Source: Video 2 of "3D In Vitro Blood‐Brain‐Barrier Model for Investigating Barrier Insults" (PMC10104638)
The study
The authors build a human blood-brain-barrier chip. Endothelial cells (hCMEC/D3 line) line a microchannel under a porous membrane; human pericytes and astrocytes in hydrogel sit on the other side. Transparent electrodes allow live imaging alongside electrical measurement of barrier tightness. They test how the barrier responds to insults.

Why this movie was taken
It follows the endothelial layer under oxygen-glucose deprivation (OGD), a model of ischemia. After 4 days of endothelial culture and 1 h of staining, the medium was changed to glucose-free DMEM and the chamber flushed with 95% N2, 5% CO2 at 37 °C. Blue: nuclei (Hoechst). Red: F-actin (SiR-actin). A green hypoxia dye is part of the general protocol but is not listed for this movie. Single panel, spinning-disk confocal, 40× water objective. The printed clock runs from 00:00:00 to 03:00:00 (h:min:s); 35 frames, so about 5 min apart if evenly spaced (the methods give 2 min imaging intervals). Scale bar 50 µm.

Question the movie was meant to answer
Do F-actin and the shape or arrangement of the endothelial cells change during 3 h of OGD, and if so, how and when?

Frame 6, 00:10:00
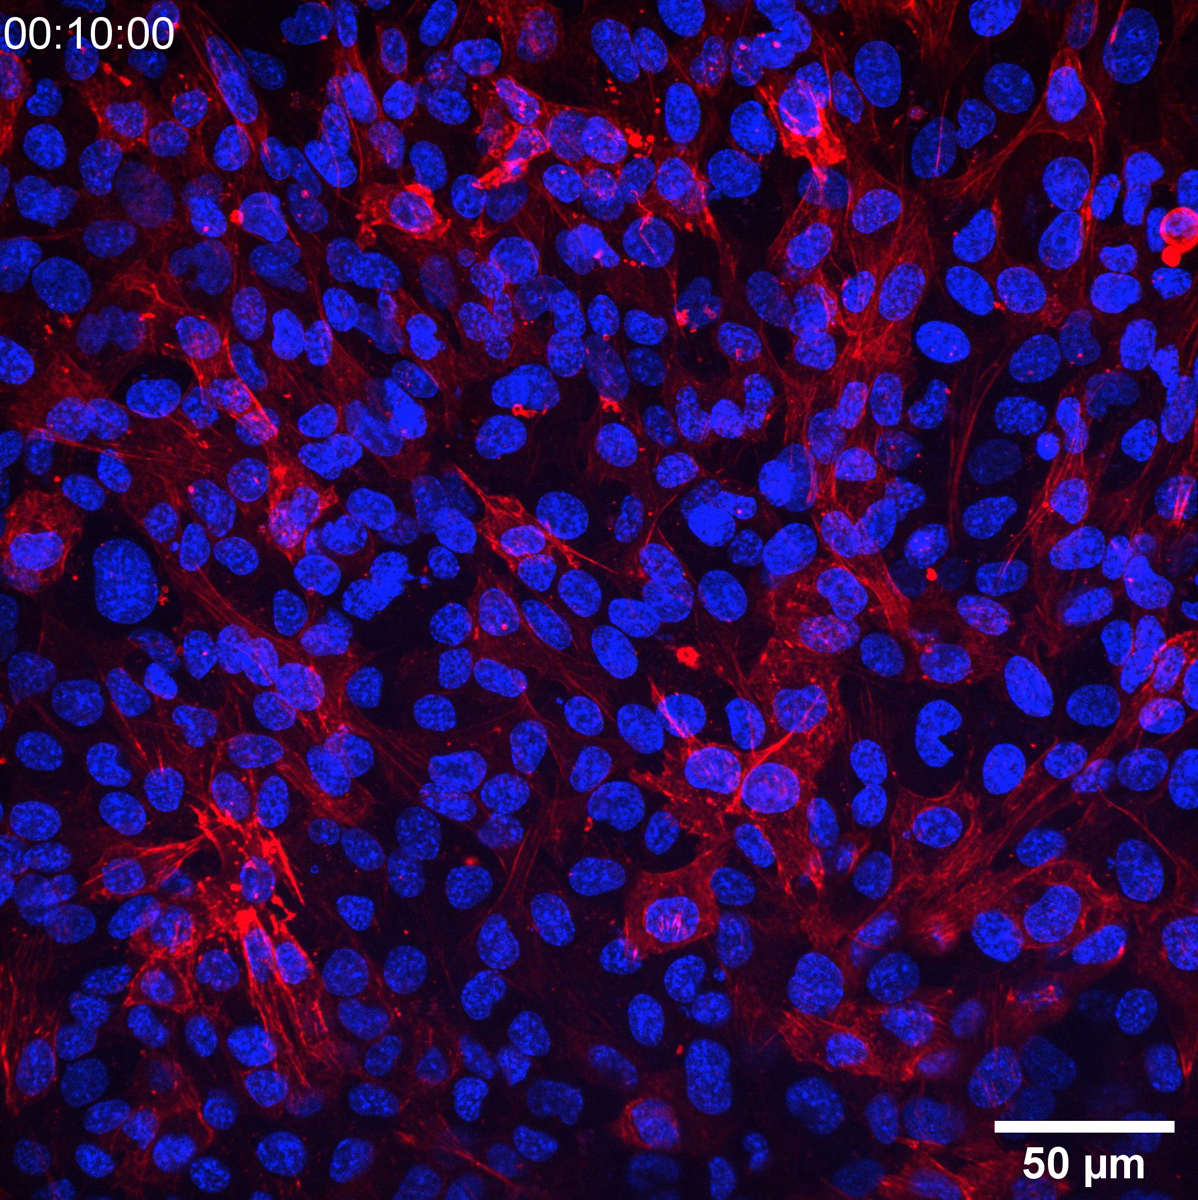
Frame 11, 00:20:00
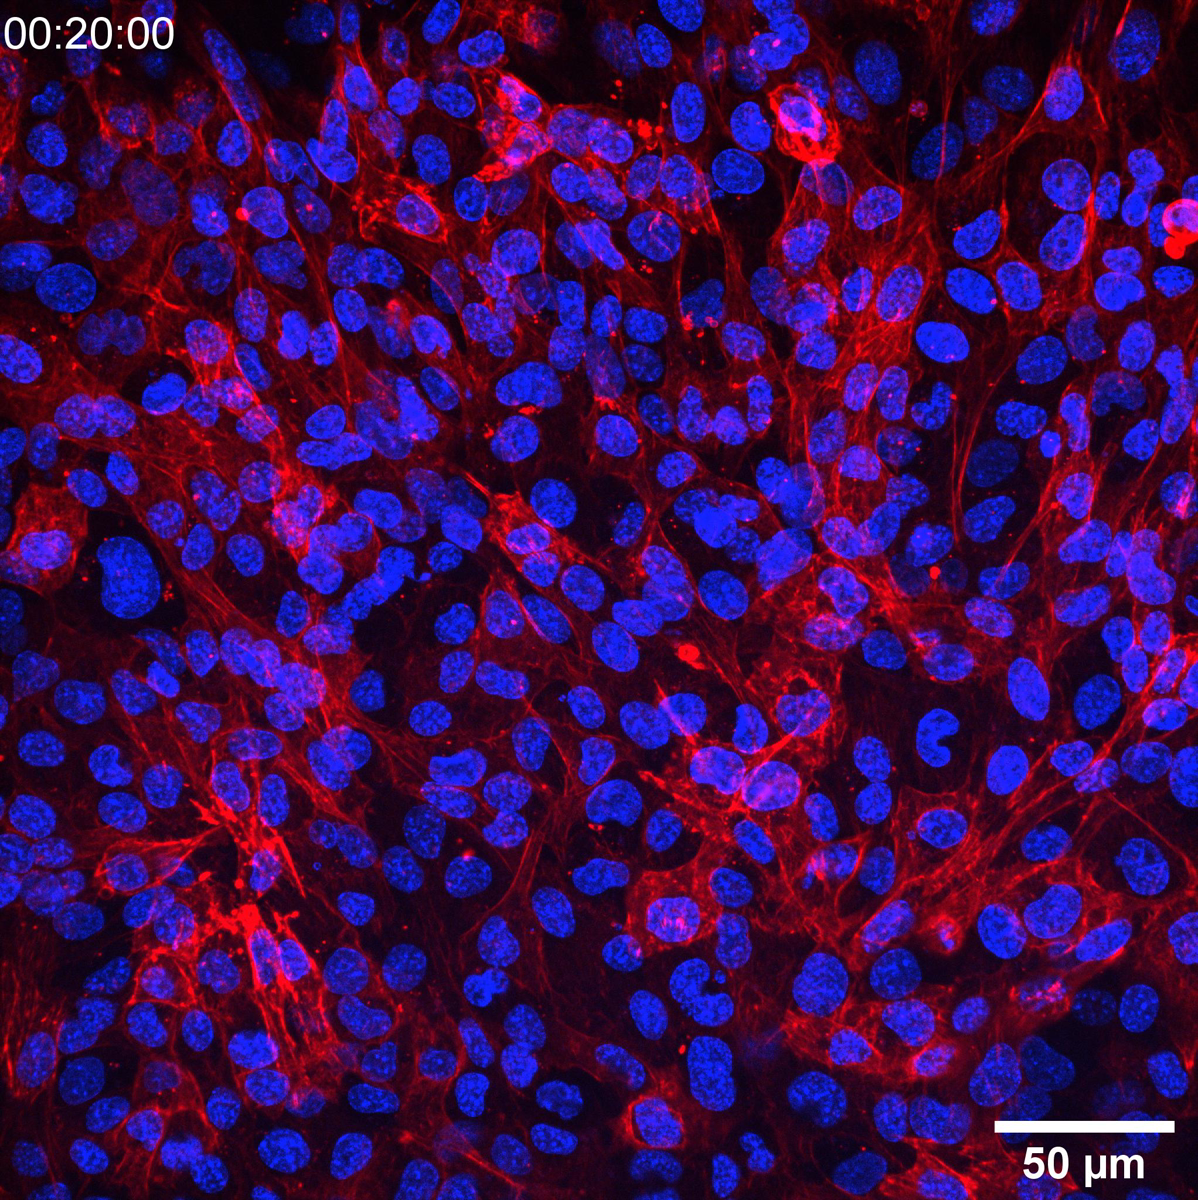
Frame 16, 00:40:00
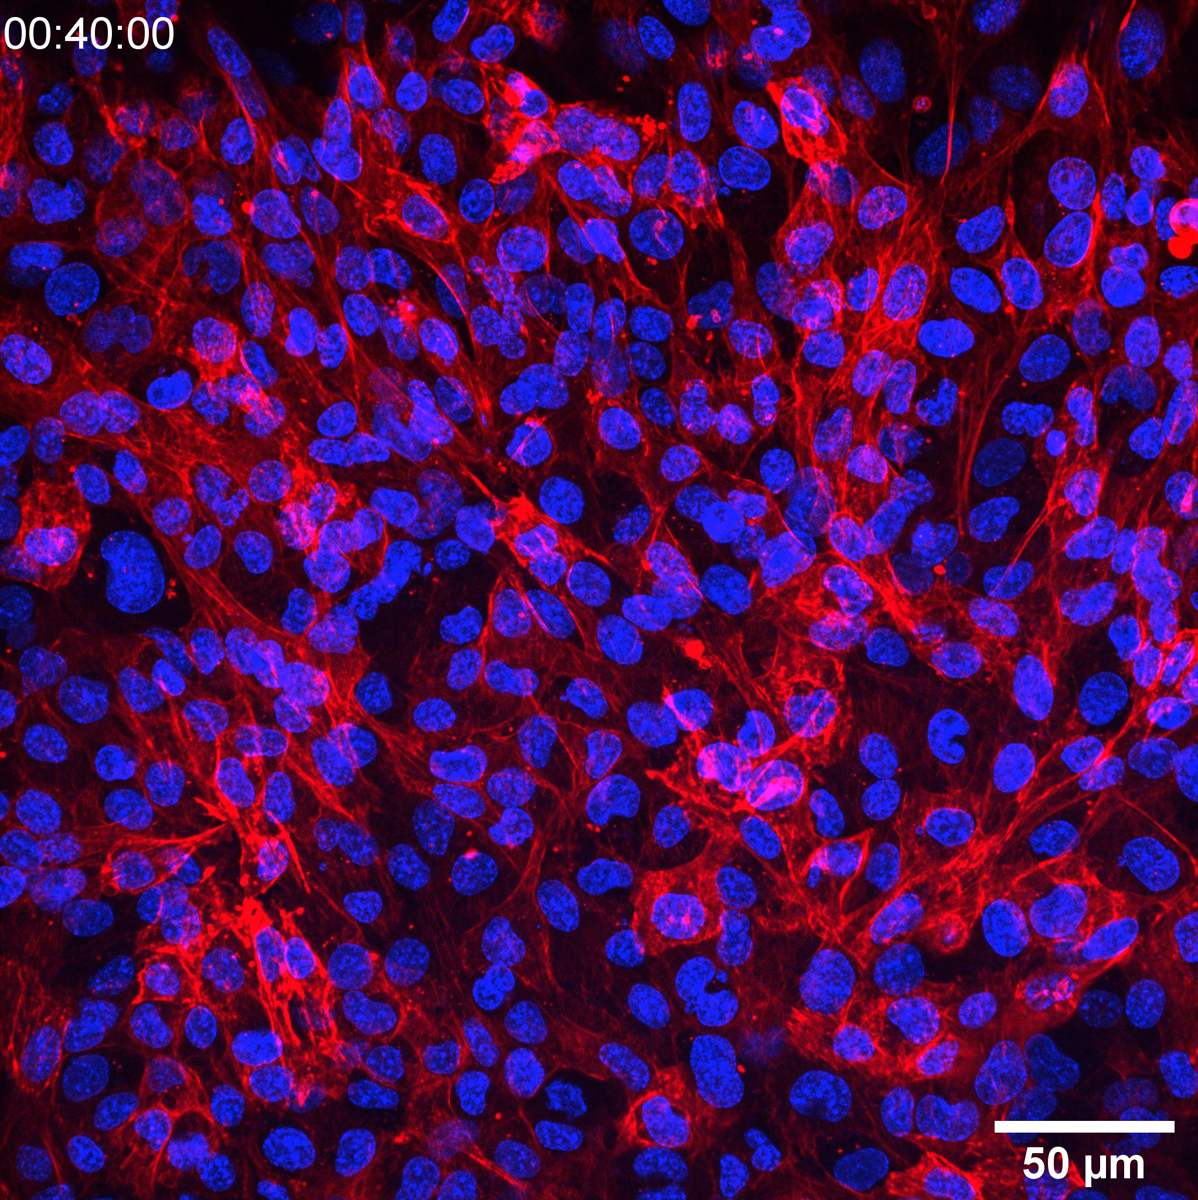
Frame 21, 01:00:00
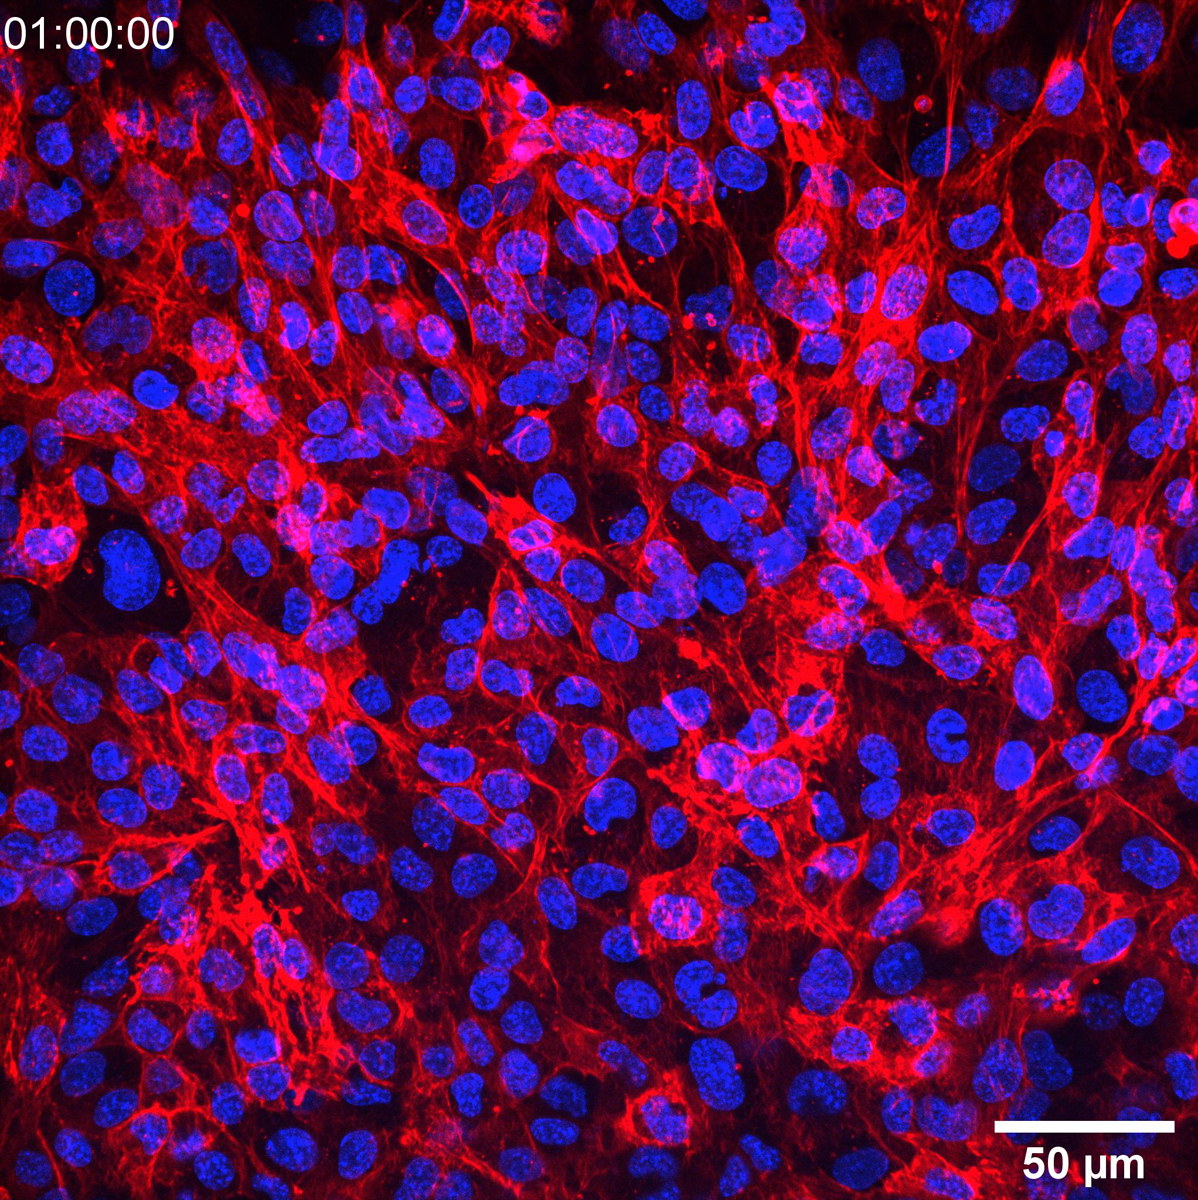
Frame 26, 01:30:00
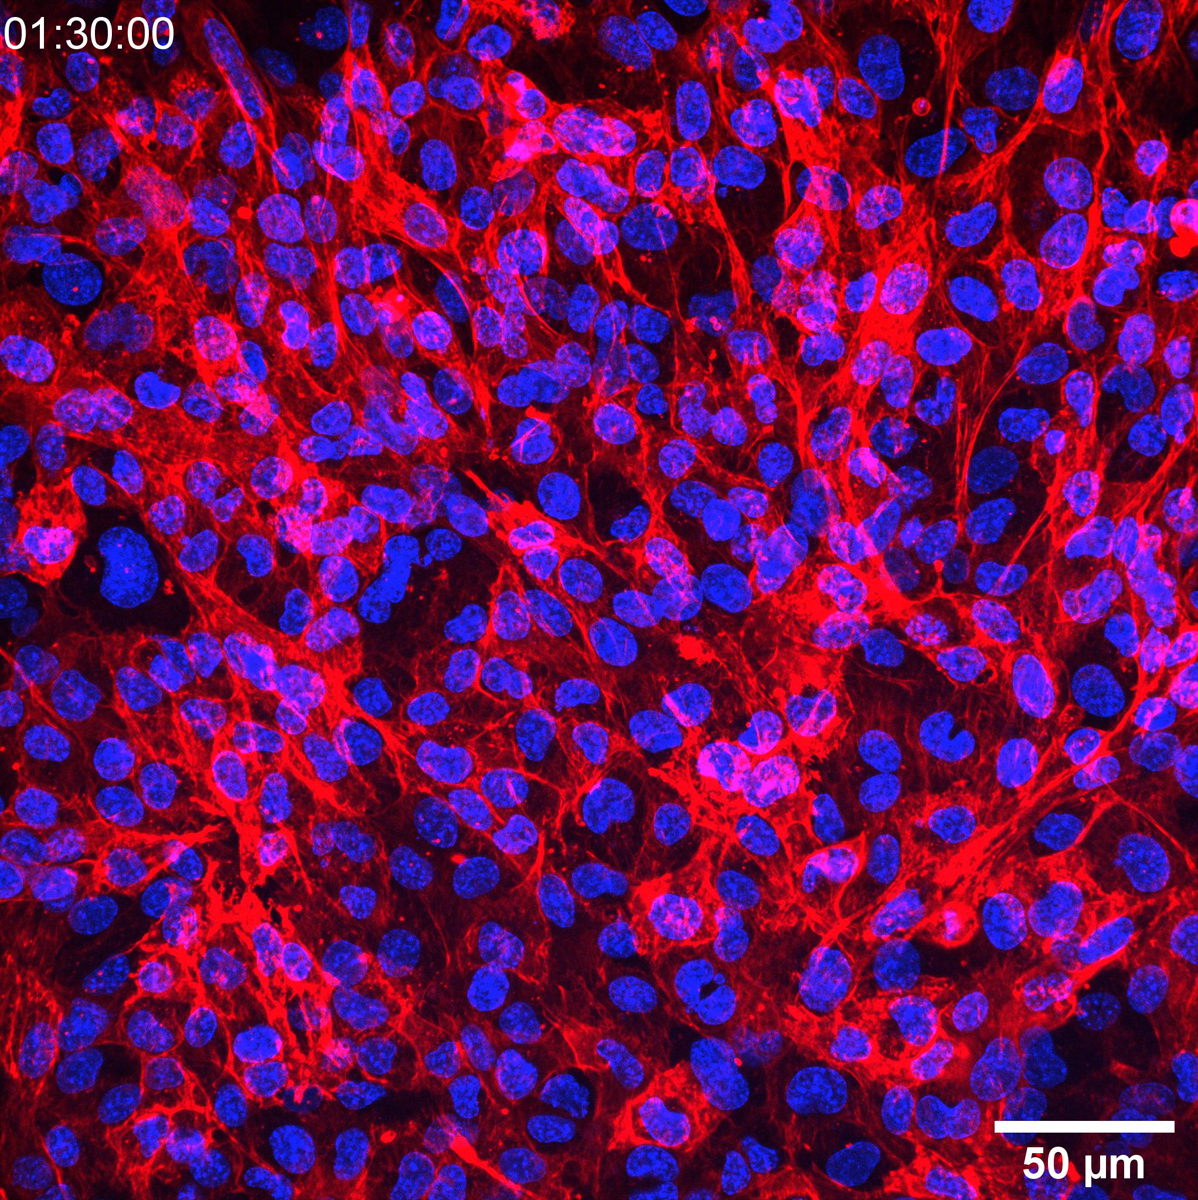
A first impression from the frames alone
A cell contracts, then respreads into a broad actin-rich sheet while still under OGD. Seen: the cell is spread at 00:04-00:06, draws in to a ragged, actin-dense rim by 00:10, regains an angular outline by about 00:28-00:32, and from about 01:00 lies as a broad, fibre-rich sheet beside the same nucleus. Inference: respreading needs actin turnover and new adhesion, so this cell probably had usable ATP well into the deprivation, and the early contraction was a reversible shock rather than a step toward death. The lower-edge cell, which never respreads, suggests neighbouring cells differ in energy reserve or adhesion. Rising dye signal could exaggerate the later sheet.

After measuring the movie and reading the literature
One blood-vessel cell shrinks back, then smooths out
In a lab model of stroke, one brain blood-vessel cell out of 247 followed suddenly pulled in within two minutes and then regained a smooth, angular outline over about 10 to 20 minutes without oxygen or sugar being returned, but whether it truly regained its area depends on how the edge is drawn, and nothing in the movies shows why it happened.

The test that would decide the cause, a normoxic or mock medium-change movie with a membrane label, does not exist in this paper. What remains is a description of one cell, 1 of 247 whose nuclei could be tracked without a break.

That cell does recoil. Between 00:06 and 00:08 its nucleus jumps 4.3 um against the field, when the median nucleus moves 0.68 um, and is quiet in the intervals either side. Its rim turns ragged and bead-like at 00:10-00:14, then smooths, and the outline is angular by about 00:20-00:24. The same interphase nucleus persists for three hours, so this is neither mitosis nor an exchange of cells. It was not at rest beforehand: an upper edge is already curled at time zero.

Area is less secure. The outline shrinks at three settings (448 to 334; 448 to 303; 397 to 341 um2), but not at a low fixed threshold (458 to 540), and it rebounds to 510 at another. Regain is seen when the edge is set relative to the cell (303 to over 500 um2) and not when set relative to the brightening field. The bead count does not isolate the episode. The late broad sheet is not secure evidence: field red rises from 38 to 107 by frame 25, this cell falls from 3.3 to 2.0 times the field, and its outline merges with an upper-left strip that was separate at first.

Video S1 has one partial match among 148 tracked cells. It starts compact, tightens slightly, then spreads to about 710 um2 while field signal is flat. A few rounded sites flatten early in the main movie too. This suggests early relaxation is not peculiar to the target, but all these cells are under OGD, so they cannot separate handling from deprivation.

The lower-edge cell collapses at 01:04-01:20 and does not recover. One cell against one, an hour apart, says nothing about energy reserve. ATP at 10-25 min is plausible but unmeasured.

The nearest opened work shows ROCK-driven rounding of interphase cells after partial detachment, and suppressed contractile blebbing in endothelium after 5 h of OGD. The source text, Figures 4 and 5, and Figures S12 and S13 describe only progressive actin build-up and contraction, not reversal in a cell. What is left as new is a single anecdote.

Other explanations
1. Early OGD triggers a contraction that the cell reverses (about 20%). For: occurs within 8 min; hypoxia dye reported by 4 min in the companion imaging. Against: 1 of 247; prolonged endothelial OGD reduces myosin phosphorylation (5 h, so a weak test).
2. The area change is mostly dye or threshold effect, with only a recoil and texture change being real (about 20%). For: no shrinkage at fixed 56 and rebound to 510 um2 at 1.7x; no area regain at field-relative thresholds; brightness jump at frame 5. Against: 4.3 um nuclear jump and visible ragged rim.
3. Later sheet belongs partly to the overlapping upper-left cell (about 60%, not exclusive of the others). For: separate strip earlier, merging masks. Against: no membrane label to settle it.
4. Focus or drift for the jump itself (about 4%): drift corrected, neighbouring intervals quiet.
5. Mitosis (under 1%): nucleus remains single and interphase-like.

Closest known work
PMC10165398 (opened, passages): nearest for the event itself; partial de-adhesion makes interphase HeLa cells round through ROCK-dependent contraction, and detached cells respread on a new substrate. Same: interphase contraction and capacity to respread. Differs: enzyme trigger, cell type, no OGD. PMC7303175 (opened, passages): nearest for the setting; endothelial cells in glucose-free medium and 0.1% O2 for 5 h lose phospho-myosin and do not form drug-induced contractile blebbing cells. Differs: fixed cells, later time, reversal on restoring oxygen or energy. PMC3179504 (not opened, abstract opening only): transient Rho/ROCK-dependent blebbing after substance P. PMC10104638 (source, opened): one-way actin build-up and contraction. Left as new: only the anecdote of one cell reversing within continued nominal OGD in minutes; cause untested.

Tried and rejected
Against the reading: shrinkage absent at fixed threshold 56 and reversed at frame 7 (510 um2) at 1.7x; area regain absent at field-relative thresholds; bead count and solidity do not isolate the episode. 2.4x threshold loses the cell. First compaction peak-to-end screen ranked the target 48 of 281 because dye rises elsewhere; replaced by a rise-and-fall screen, which recovers the target but has many false hits (7 of 8 in the main movie, 2 of 3 in S1). At the looser 1.2x cut it flags 15 and 8; the additional hits were not inspected, so the count of 1 could be an undercount. In Video S1 the 1.5x area is unstable after frame 10 (165 um2 at frame 12). A first combined script gave no output. Drift and mitosis rejected. Literature searches 15-17, 25, 26, 30, 31 found no report of this within continued OGD, but search covers titles and abstracts only.

